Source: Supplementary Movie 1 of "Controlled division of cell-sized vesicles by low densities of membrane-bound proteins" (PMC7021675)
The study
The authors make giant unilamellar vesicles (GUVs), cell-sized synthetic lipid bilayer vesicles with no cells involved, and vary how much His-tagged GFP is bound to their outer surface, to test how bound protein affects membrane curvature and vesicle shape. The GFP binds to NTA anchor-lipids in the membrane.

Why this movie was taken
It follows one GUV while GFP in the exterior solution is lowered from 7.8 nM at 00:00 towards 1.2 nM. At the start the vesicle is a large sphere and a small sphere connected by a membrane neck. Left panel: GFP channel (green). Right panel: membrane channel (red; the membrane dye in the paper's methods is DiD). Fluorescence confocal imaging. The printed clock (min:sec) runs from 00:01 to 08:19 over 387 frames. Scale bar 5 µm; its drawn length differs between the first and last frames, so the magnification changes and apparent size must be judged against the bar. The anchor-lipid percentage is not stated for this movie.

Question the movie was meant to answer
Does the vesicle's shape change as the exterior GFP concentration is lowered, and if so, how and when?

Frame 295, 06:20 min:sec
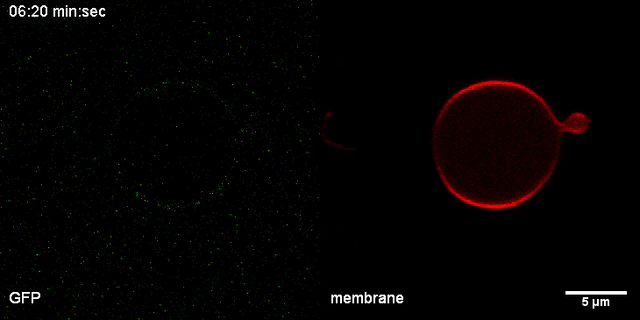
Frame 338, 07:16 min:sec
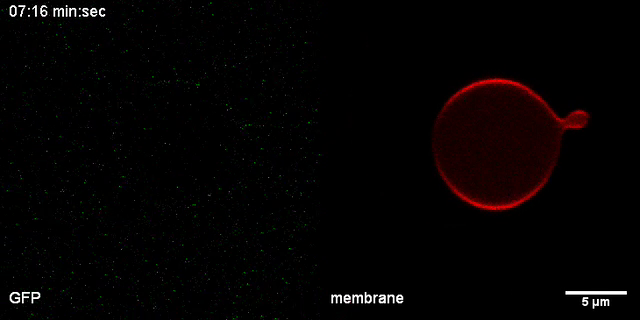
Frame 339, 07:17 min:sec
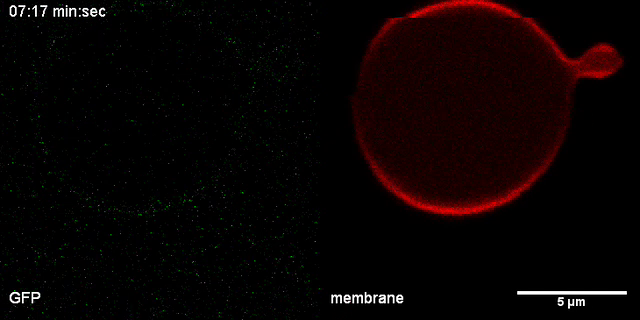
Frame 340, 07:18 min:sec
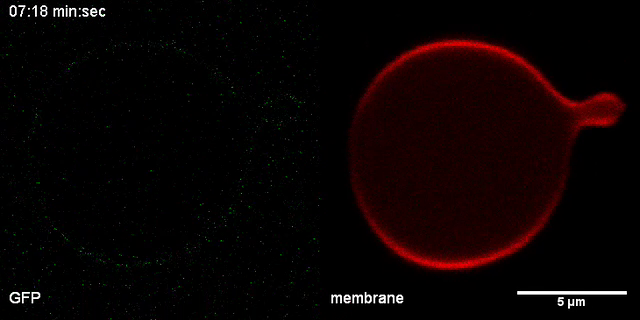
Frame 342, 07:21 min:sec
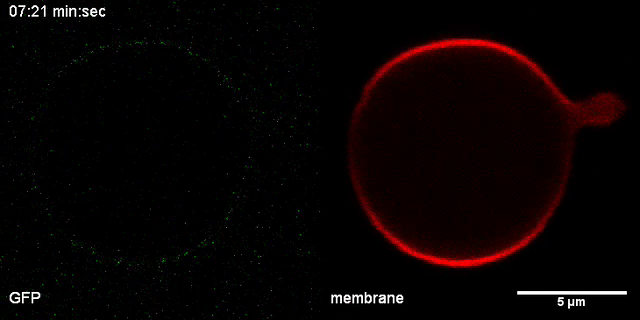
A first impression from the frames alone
The bud passes through a slow, graded open-neck regime before merging, and it starts before the authors' stated opening time. Seen: after about five minutes of a stable fine neck, the mother's flank becomes a lasting concave slope from about 05:37. Per the notes, the apparent outer neck width drifts from about 0.8 to nearly 1.2 µm by 07:16 while the bud narrows from about 2 to 1.8 µm. Separated walls are resolved at 07:17-07:26. The authors place opening at 06:51 (1.2 nM). Established: a closed outward neck is stable only above a spontaneous-curvature limit. Inference: below that limit the vesicle follows a series of open-necked shapes, so opening is graded and not a single snap. The early widening is near the resolution limit, so its exact onset is uncertain.

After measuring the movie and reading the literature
Bud neck widens slowly, then bud snaps in
In one synthetic vesicle, as a curvature-inducing protein is washed off, the neck joining a small bud widens gradually for about two minutes or more, beginning before the time the authors give for opening, and the bud is then swallowed within a few seconds.

What cannot be settled here comes first. There is one vesicle, no hold at constant GFP and no calibrated coverage, so the cause of the neck's widening is inferred.

A bud on a giant vesicle is held by a narrow membrane neck while bound GFP gives the membrane enough preferred curvature. Here GFP is washed away and the bud is eventually swallowed. The first reader claimed that the neck widens gradually and earlier than the authors say.

That is so in this vesicle. I aligned every frame to the bud and measured against the scale bar, which changes at frame 339. Apparent neck width rises from about 0.55 to 0.98 µm while the bud narrows from about 1.95 to 1.70 µm. A hinge model dates the start to about 03:50. A stricter test, requiring values beyond everything in frames 1-150, gives 04:51 for the bud and 05:30 for the neck, near the reader's 05:37. Two separate walls are seen in 0 of 180 frames early on and in 16 of 41 frames between 05:58 and 06:51. All dates precede the authors' 06:51. Focus-matched frames keep the difference. Against a simple story, the neck first narrows slightly, under different focus, while GFP is already falling.

The ending differs from the reader's picture. The protrusion holds at 2.6-2.9 µm until 07:29, then most of it is gone by 07:33. Opening is graded; retraction is a snap.

Curvature elasticity can explain both. Shapes that I computed at fixed area and volume have, for 3 of 3 bud sizes, an open-neck branch that ends at a neck radius near 0.3 µm. Rendered with 0.14 µm blur, those shapes look about as wide as the neck just before collapse. The match depends on that blur, the real bud narrows more than the model, and the model is unreliable for very thin necks. A relaxation that does not track current GFP is equally untested. The early 'closed' neck also does not look like two touching spheres, so it may have been slightly open or a short tube throughout.

The paper reports opening, a transient pear and retraction, shows a pear at low GFP in Fig. 1b, and has the open/closed boundary in Fig. 2c. Its figure of this vesicle has no frame between 00:00 and 07:19. Bud readsorption over minutes is known from light-switched vesicles (PMC6096984). What remains new is a measured time course in one vesicle and an earlier opening time: a new case of expected physics.

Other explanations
1. Constant-rate relaxation after one early trigger, not tracking GFP (20%). Not excluded: no constant-GFP hold.

2. Osmotic or area change (8%). The paper states constant osmotic conditions. Mother radius 5.01 to 5.10 to 5.05 µm is a small drift that could be focus.

3. Defocus or bud tilt (5%). For: focus change near frame 245 and the early narrowing. Against: focus-matched comparison and covariates, bud narrowing before the focus change, 0 of 180 dips early against 16 of 41 before 06:51.

4. Compatible addition (about 35%): the neck was slightly open, or a short thin tube, from the start, so onset is only when blur stops hiding it. At frames 121-150 the bud stands off the mother (tip 2.44 µm; touching spheres render at 1.7-1.8). A 0.45-0.6 µm tube and an open neck of radius about 0.12 µm both come near, neither fits fully.

5. The reader's 'graded and not a single snap': right for the neck, wrong for the retraction.

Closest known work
- PMC7021675 (source, opened): same vesicle and event, same open/closed boundary; gives one opening time and no neck-width course.
- PMC6096984 (opened), nearest other paper: light-switched GUV buds are readsorbed in about 2 min (about 4 min without blue light), with the same open/closed neck line and a neck condition. In the passages read, no neck-width course and no slow-then-fast split.
- PMC7986748 (opened, searched for 'neck', no match).
- PMC10784401 (abstract only): multisphere neck theory.
- Recalled, not opened: Seifert, Berndl and Lipowsky 1991 phase diagram, with pear shapes between a limit-shape line and a discontinuous transition; if recalled correctly it predicts this course.

Left as new: a measured neck-width time course for one protein-unbinding event, and the earlier onset in this movie.

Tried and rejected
- Two contour fits failed (crash; bud fitted instead of mother because side walls are dim).
- Second moment of the neck profile: hinge at 239 with a wide range; not relied on.
- My first statement that onset is clearly earlier than the reader's: withdrawn. The hinge gives about 03:50, the model-free test 04:51 (bud) and 05:30 (neck).
- GFP coverage against time: display clipped, exterior signal rises as the ring falls.
- 50% threshold: unstable early.
- Movie 2 as control: transmitted-light-like images, tumbling spheres, no resolvable neck.
- Movie 4: exterior time constant about 121 s deep in the channel, but another channel, so X(t) here is unknown.
- Model at neck radius below about 0.15 µm: mesh too coarse.

